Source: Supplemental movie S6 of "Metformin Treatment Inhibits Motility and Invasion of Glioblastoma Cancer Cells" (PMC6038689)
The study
The authors treat two human brain tumour cell lines, SF268 and U87, with the diabetes drug metformin, and examine survival, movement on a flat surface, invasion, adhesion to collagen and the PI3K/Akt signalling pathway.

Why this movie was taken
It belongs to the test of the PI3K pathway. SF268 cells were treated with wortmannin (100 nM), a PI3K inhibitor, and filmed moving randomly in medium with serum; no metformin is mentioned for this movie. A separate movie (S5) shows the DMSO control. Single panel, greyscale transmitted light (it looks like phase contrast), with no fluorescent marker. 20x objective, heated stage at 37°C, medium overlaid with mineral oil. The methods give one image every 60 s or every 3 min for 2 h; the 121 frames fit 60 s, but the interval for this file is not stated. No clock or scale bar is visible. How long wortmannin was present before filming is not stated.

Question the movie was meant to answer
How do individual SF268 cells move and change shape when PI3K is inhibited?

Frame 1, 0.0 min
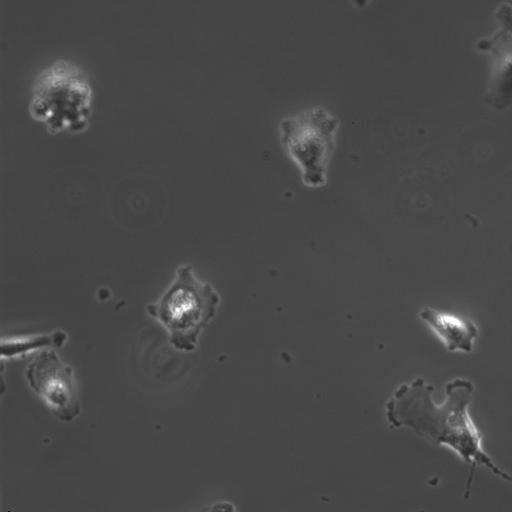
These are isolated SF268 glioblastoma cells crawling on a flat surface with almost no neighbours to steer them, so each must set its own front and rear. In migrating cells generally, growth-factor receptors and integrins activate PI3K, which makes PIP3 at the membrane. PIP3 helps recruit Akt and activators of Rac, and Rac drives branched actin assembly that pushes out a lamellipodium, while adhesions grip and myosin pulls up the rear. Wortmannin blocks PIP3 production, so the movie asks how much protrusion, polarity and travel survive without it. The drug is already present but has not abolished spreading or polarity. The large cell at lower right has a broad, thin lamella split into two lobes, with phase-dark rims that are probably ruffles or thickened edges, and thin tails opposite them that look like retraction fibres. The cell left of centre is multipolar, with short protrusions around a thick, phase-bright body, so no single front dominates. The upper-left cell is rounded and lumpy, perhaps blebbing, poorly attached or dying; a still cannot decide. These shapes may partly predate the drug, and only later frames can show which edges are advancing. Any effect of PI3K inhibition needs the DMSO movie for comparison.

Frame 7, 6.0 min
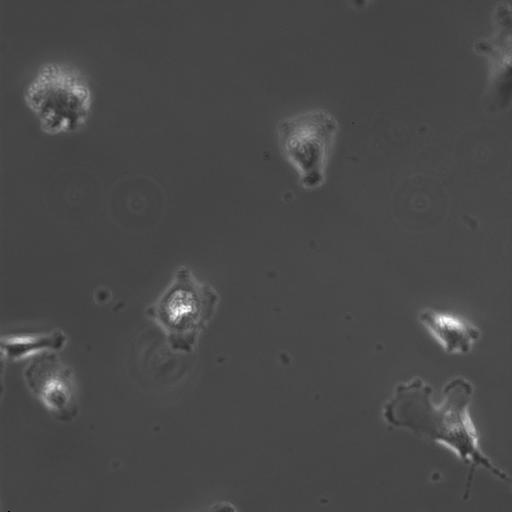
The rounded upper-left cell is the most active: its surface bulges and subsides from minute to minute while the cell stays in place. A lobe stands out on its upper-left side at 1 min, has merged into a rounder outline by 2 min, and another bulge juts from its left side by 6 min. This strengthens the blebbing reading. In blebs generally, myosin-driven pressure inflates membrane that has come away from the cortex, then actin reassembles beneath it and pulls it back. The cycling shows a mechanically active cortex, but does not distinguish poor attachment or early death from healthy blebbing, or show that wortmannin caused it.

The spread cells barely travel. The lower-right cell keeps both lobes and its tails, so protrusion and rear release yield no clear net movement, perhaps because adhesions hold both ends. Its rims look fainter, but slight defocus could explain that, so I would not infer ruffle loss. Six minutes is too short to call this PI3K-dependent arrest.

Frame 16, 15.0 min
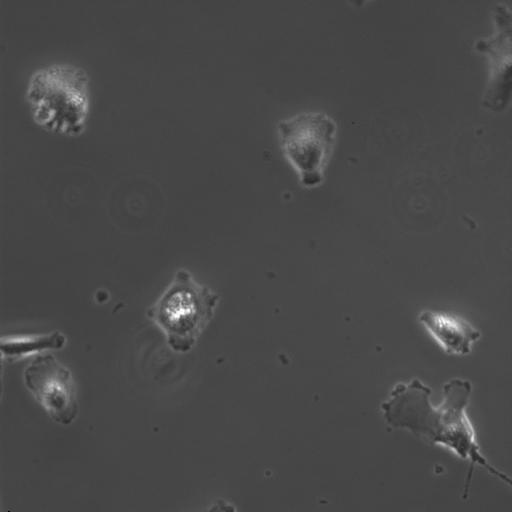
The lower-right cell has begun to shift its body forward while its front stays put. Its nucleus and the granules behind it have slid toward the larger lobe by roughly a quarter to a third of a nuclear width, whereas the lobe's outer margin keeps its place and only reshapes small knobs, and both tails hold. Actomyosin is therefore probably drawing the body into lamella that is already spread, rather than following new protrusion. The upper-middle cell keeps its narrow rear, and its broad margin now looks flatter between two knobby corners, with no clear advance. The multipolar cell keeps competing processes and shows no dominant front. Some actin-based edge activity probably persists, but is too local or short-lived, or too well balanced by adhesion, to carry a front outward. Reduced PIP3 could contribute, but slow baseline motility would look similar.

The lower-right cell's rims are distinct again as focus sharpens across the field, supporting defocus rather than ruffle loss earlier.

The upper-left cell still blebs in place: bulges stand out on its left and lower sides at 8–9 min, the outline is more compact by 12 min, and the left side bulges again at 14 min. Such repeated recovery indicates a cortex that can still contract and repair, arguing against a cell already dead, though not against early death.

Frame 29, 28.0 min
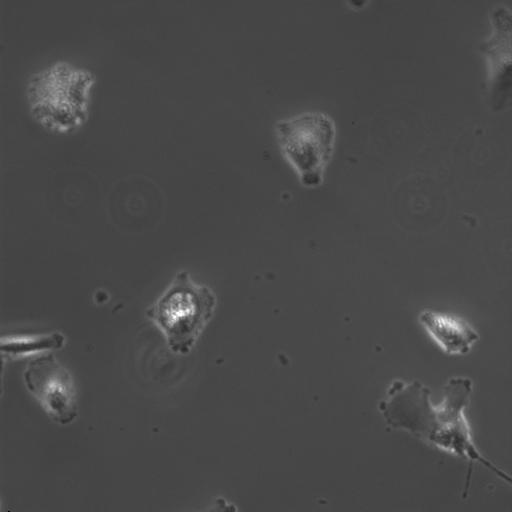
The lower-right cell keeps drawing its body forward, so it is not stationary even though its outline nearly is. Its nucleus and granules now lie about half a nuclear width nearer the larger lobe than at the start, while the knobby lobes gain little ground and both tails still trail from the rear. The other spread cells stay in place and only remodel their margins. The multipolar cell's ragged right edge becomes a smoother, rounded rim and its lower process turns knobbier, but no front takes over. The upper-middle cell slightly reshapes its broad margin while its narrow rear holds. Actin turnover at the edge and rear contraction probably continue, while little sustained protrusion follows. That would fit weak PIP3-to-Rac signalling, but firm adhesion or naturally slow motility would fit too.

The upper-left cell changes where its surface deforms. The large lower-left bulge at 15 min is gone by 17 min, the outline is fairly round and finely textured by 26 min, and a lobe then juts from the upper right by 28 min with an indentation below it. Its cortex is thus still active, without steering the cell anywhere; uneven contraction or a fresh bleb could produce this shape.

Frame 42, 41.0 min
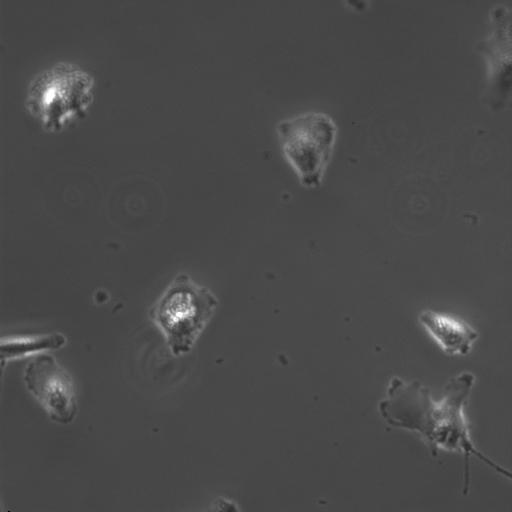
The lower-right cell redistributes its edge while its body goes on creeping forward. Its nucleus has now moved toward the larger lobe by at least two-thirds of its own width since the start, and the rear margin near the tails draws in, yet both tails stay anchored. The right lobe narrows into a finger-like process that reaches slightly farther out. On the larger lobe, the knobs at the outer end merge into a thick rim while those along its upper margin fade, and a short spike appears under the body by 41 min. Rear contraction thus outpaces protrusion, which is becoming confined to a few sites. Weak PIP3-to-Rac signalling could favour narrow processes over a broad advancing lamella, but one cell without the control cannot show that.

The upper-left cell reabsorbs its upper-right lobe by 30–32 min. From 34 min its interior becomes brighter, strongly so by 41 min, as its lower edge turns ragged. Its neighbours do not brighten similarly, so it is probably thickening or partly lifting locally, perhaps through cortical contraction; early death remains possible.

The multipolar cell's rounded right rim becomes angular and the upper-middle cell's rear knob turns ragged, but neither travels.

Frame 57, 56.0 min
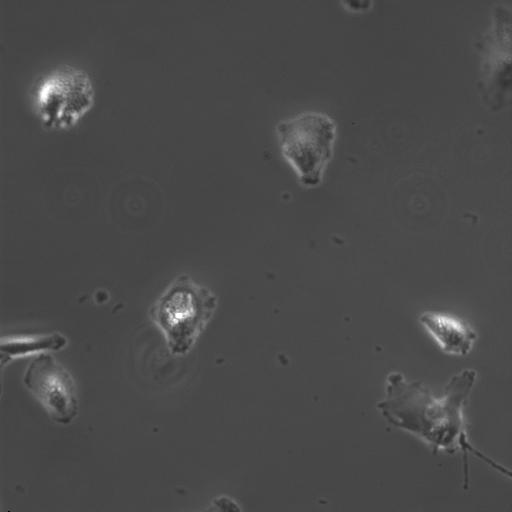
The upper-left cell is becoming more compact while its cortex keeps cycling. Its left margin draws in over the interval, leaving a smaller, rounder outline, and its bright interior persists, which supports the cell having thickened rather than inflated a passing bleb. Its lower-right edge changes every few minutes: notched at 44 min, smooth by 46 min, lumpy at 48 min, pointed at 51 min and blunt at 54 min. Actomyosin contraction with local bleb repair would explain this; loss of adhesion or early death remains possible.

The lower-right cell's nucleus has now moved about one nuclear width toward the larger lobe since the start, with its rear pulling in at the tail base although both tails hold. Its front does not match that advance. The concave margin beneath the larger lobe relaxes into a nearly straight edge, the lobe's upper corner swells into a distinct knob by 54 min, and its outer end sharpens to a point as the thick rim there thins. Contraction therefore still shifts the body while broad protrusion fails to follow. The multipolar cell's right corner becomes rounder and beaded, while the upper-middle cell stays put. Reduced PI3K signalling could allow edge remodelling without a dominant front, but the control is needed.

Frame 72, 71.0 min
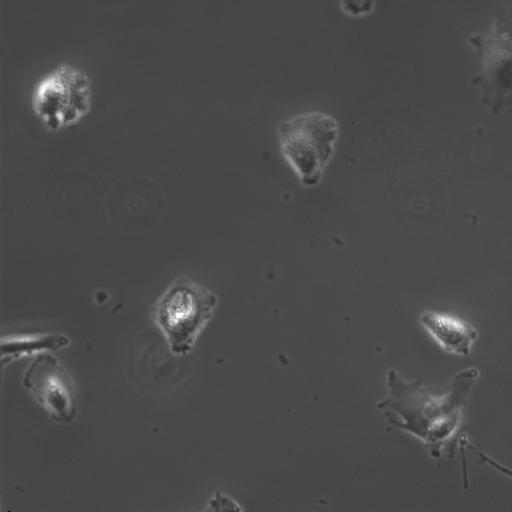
The lower-right cell pulls its rear away from its tails. A gap opens beside the tail base between about 60 and 66 min, and by 71 min both tails lie beyond it, still stuck to the substrate and meeting near a small knob that turns phase-bright. Actomyosin tension probably drew the body away faster than the adhesions could disassemble, thinning the connection; a tether or sheet too thin to see may remain. Contractility thus persists under wortmannin.

This tests the earlier idea that the tails were holding the cell back. The body had already been creeping forward and does not surge: its nucleus gains only a few more pixels, a small fraction of its width. The front also responds little: the right lobe's tip reaches slightly farther, while the larger lobe's swollen corner slims to a narrow process and the margin between its two corners becomes concave. Weak protrusion or other adhesions may therefore limit travel more than the tails do, though the time since withdrawal is short.

The upper-left cell keeps blebbing in place, with an upper-right bulge at 58 min, a rounder outline by 68 min and a lobed right side by 71 min. The multipolar and upper-middle cells barely change.

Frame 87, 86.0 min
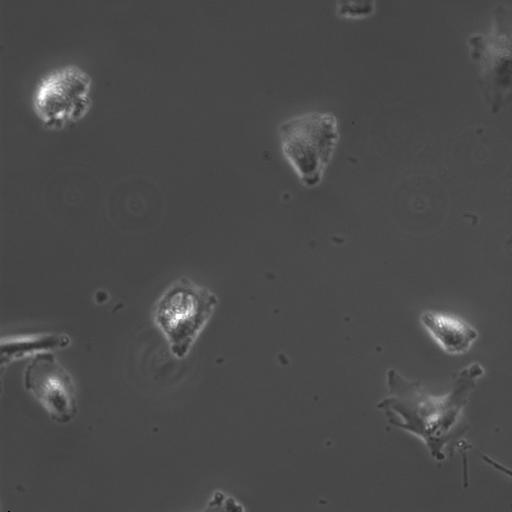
The lower-right cell's body keeps moving after its rear pulled away. Its nucleus slides roughly another third of its width toward the larger lobe between 71 and 86 min, making well over one nuclear width since the start, while that lobe holds the same corners and the right lobe extends only slightly, ending in a short forked tip. The cell is therefore shifting its contents forward between lobes that advance little, as contraction with weak or divided protrusion would produce. Poor PIP3-to-Rac signalling could allow this, though slow baseline motility would look alike. The steep, bright rear edge fades, so the rear has probably flattened, and the body tapers there into a pointed, knob-ended process. The longer tail thins beside its knob until it looks interrupted; a faint line still crosses the gap at 74–80 min, so its contents have probably drained away from a fibre that is not clearly broken.

The upper-left cell forms a deep cleft between two right-side lobes at 76 min, largely fills it by 78 min, and is notched again by 86 min, so its cortex still contracts and recovers in place. The multipolar cell's lower process narrows to a point without moving the body, and the upper-middle cell barely changes.

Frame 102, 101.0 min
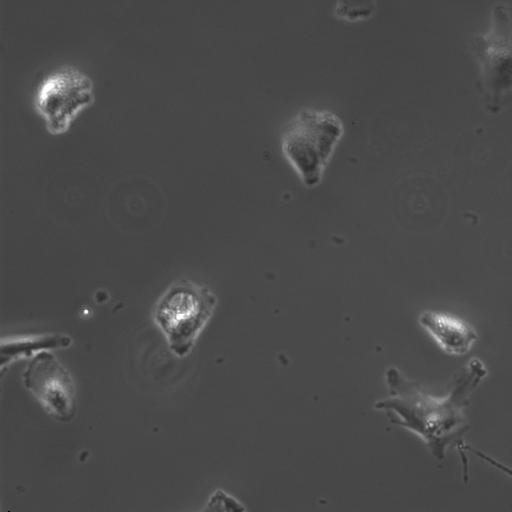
The rounded upper-left cell is still driven by a contractile cortex, and its deformations remain brief and shift from site to site. It draws out a point on its right side by 96 min, is nearly round again at 98 min, then pushes a large lobe from its lower edge by 101 min while the margin beside the lobe pulls in. A bleb under internal pressure would explain this rise within about three minutes. The cell stays in place.

The upper-middle cell is now more active: its right front corner pushes out at about 88–90 min and rounds up with a phase-dark rim, probably a ruffle, while its left corner draws in. Its narrow rear holds, so the edge shifts sideways more than the cell advances. Some protrusion therefore persists despite PI3K inhibition.

The lower-right cell's forward creep nearly stops: its body hardly moves from 86 to 101 min, the opposing lobes remain, and its rear process loses its dark knob. The longer tail becomes visible again all the way to the knob from about 94–98 min, which suggests that material has refilled a thin fibre that was still there, although focus could contribute.

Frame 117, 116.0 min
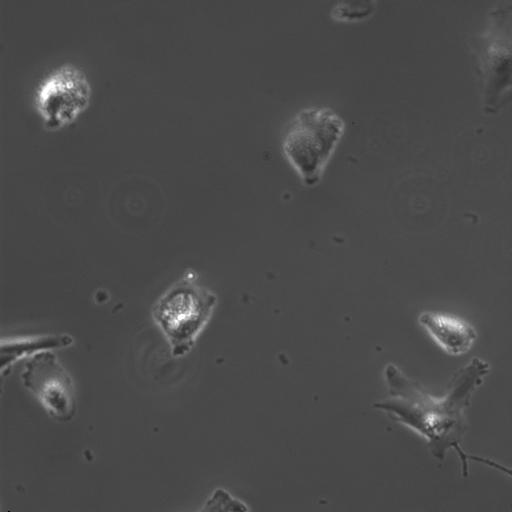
The lower-right cell is still mechanically linked to its tails. Between about 111 and 116 min the two strands, which had met at a small knob, close together into a Y whose stem reaches the cell's thin rear margin, and the shorter strand's far end has drawn in. Tension through a tether previously too thin to see probably zipped the strands together; a thin rear margin spreading back onto the knob could also have made the contact. Either way, the rear's release is only partial, and tethering regains some weight as a restraint now that the body has nearly stopped creeping. Ahead, the right lobe's tip broadens, but the opposing lobes still compete.

The upper-left cell retracts its lower lobe by 104 min, then bulges at its upper right at 108 min and right side at 114 min before rounding up again, so contraction and repair continue. The upper-middle cell's dark corner rim breaks into small knobs without advancing, so that protrusion was not sustained. The bright dot at the multipolar cell's edge drifted in from outside and is not a bleb.

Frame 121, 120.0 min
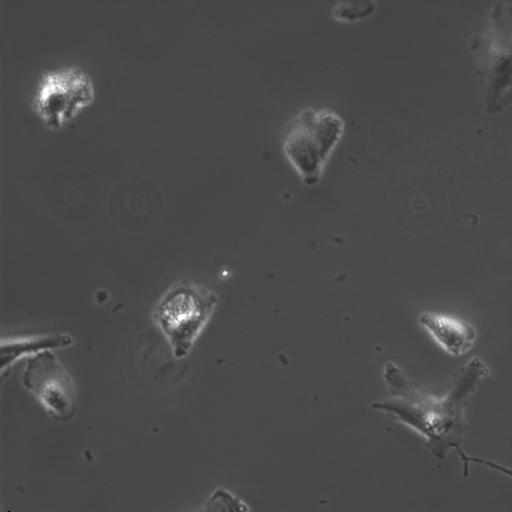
The upper-left cell ends the movie still blebbing. It pushes out a right-side lobe at 117 min, rounds up over the next two minutes, and bulges on the right again at 120 min, beside a drawn-in lower-right margin. Its cortex has thus kept yielding and recovering in place for two hours, which makes rapid death unlikely, though not a slow decline.

The spread cells do not travel in these last minutes. The upper-middle cell's front dips between its two corners as its narrow rear holds, and the lower-right cell keeps its opposing lobes and its rear tether. The bright dot leaves the multipolar cell, confirming that it was a loose particle.

Overall, these cells retain contractility and local protrusion under wortmannin but rarely sustain one front. Only the lower-right cell shifted its body appreciably, by about one and a half nuclear widths, mostly in the first 86 min. Weak PIP3-to-Rac signalling could explain the poor protrusion, as could firm adhesion. Slow baseline motility is a serious alternative: in the DMSO movie most cell bodies also shift little while their margins remodel. Wortmannin binds PI3K covalently (PMC6100554) but is itself unstable in medium, so inhibition may also have faded.

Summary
In crawling cells generally, PI3K makes PIP3, which helps activate Rac and actin-driven protrusion, while adhesions grip and myosin pulls up the rear. Under wortmannin, most of these SF268 cells reshape without travelling over two hours (times assume one frame per minute). The lower-right cell is the exception. Its nucleus creeps about one and a half nuclear widths toward its larger lobe, mostly by 86 min, while the front gains far less. Its rear pulls away from its tails at about 60–66 min but stays linked, and the two tail strands form a Y by 116 min. Its right lobe narrows from about 41 min, and by 101–120 min three long arms and a short rear process replace the broad lamella. The cell left of centre loses its upper and left processes between 0 and 101 min, leaving a teardrop shape whose body shifts only slightly. The upper-middle cell holds its narrow rear while its front corner pushes out at about 88–90 min, then breaks into knobs by 116 min. The upper-left cell blebs in place throughout and becomes more compact, so its cortex still contracts and recovers.

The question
The movie answers partly. It shows how these cells behave: margins extend, retract and ruffle locally while most bodies stay nearly in place, as comparison of 0, 56 and 120 min shows. The lower-right cell moves its body forward without a matching advance of its front and trades a broad lamella for narrow, opposing arms (0, 56, 101 min); the cell left of centre simplifies its outline; the upper-left cell only blebs. Contractility and short-lived protrusion therefore persist, but no cell sustains a broad advancing front. The movie cannot show that PI3K inhibition causes this. In the DMSO movie, most of the few cell bodies followed also shift little, including one isolated cell whose margins remodel, so slow travel alone is not evidence of a drug effect; those cells are mostly crowded, which limits the comparison. Tracking of more cells and evidence that PI3K stayed blocked are needed, since wortmannin is unstable in medium.

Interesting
1. The lower-right cell's body creeps into its own lamella, which collapses into arms with concave margins between them (0–120 min). Weak Rac activity with intact contraction between adhesions could produce this. The movement and shape change are clear; their cause is uncertain. A Rac biosensor with paxillin imaging, comparing wortmannin, DMSO and a more stable PI3K inhibitor, would test it.

2. The two tail strands join into a Y (about 111–116 min). Tension through a thin tether could zip them together, meaning that the rear stays mechanically loaded after it draws in; a thin rear margin spreading back onto the strands is another possibility. The geometry is fairly clear; the mechanism is a guess. Membrane and actin labels, laser cutting of the stem to look for recoil, and traction force measurement would test it.

3. The cell left of centre becomes teardrop-shaped with hardly any travel (0–101 min). Shape asymmetry may thus be separable from migration here. I am confident of the shape, less so that it reflects internal polarity. Imaging a PIP3 reporter, active Rac and myosin, then washing out a reversible inhibitor, would show whether that shape predicts direction.

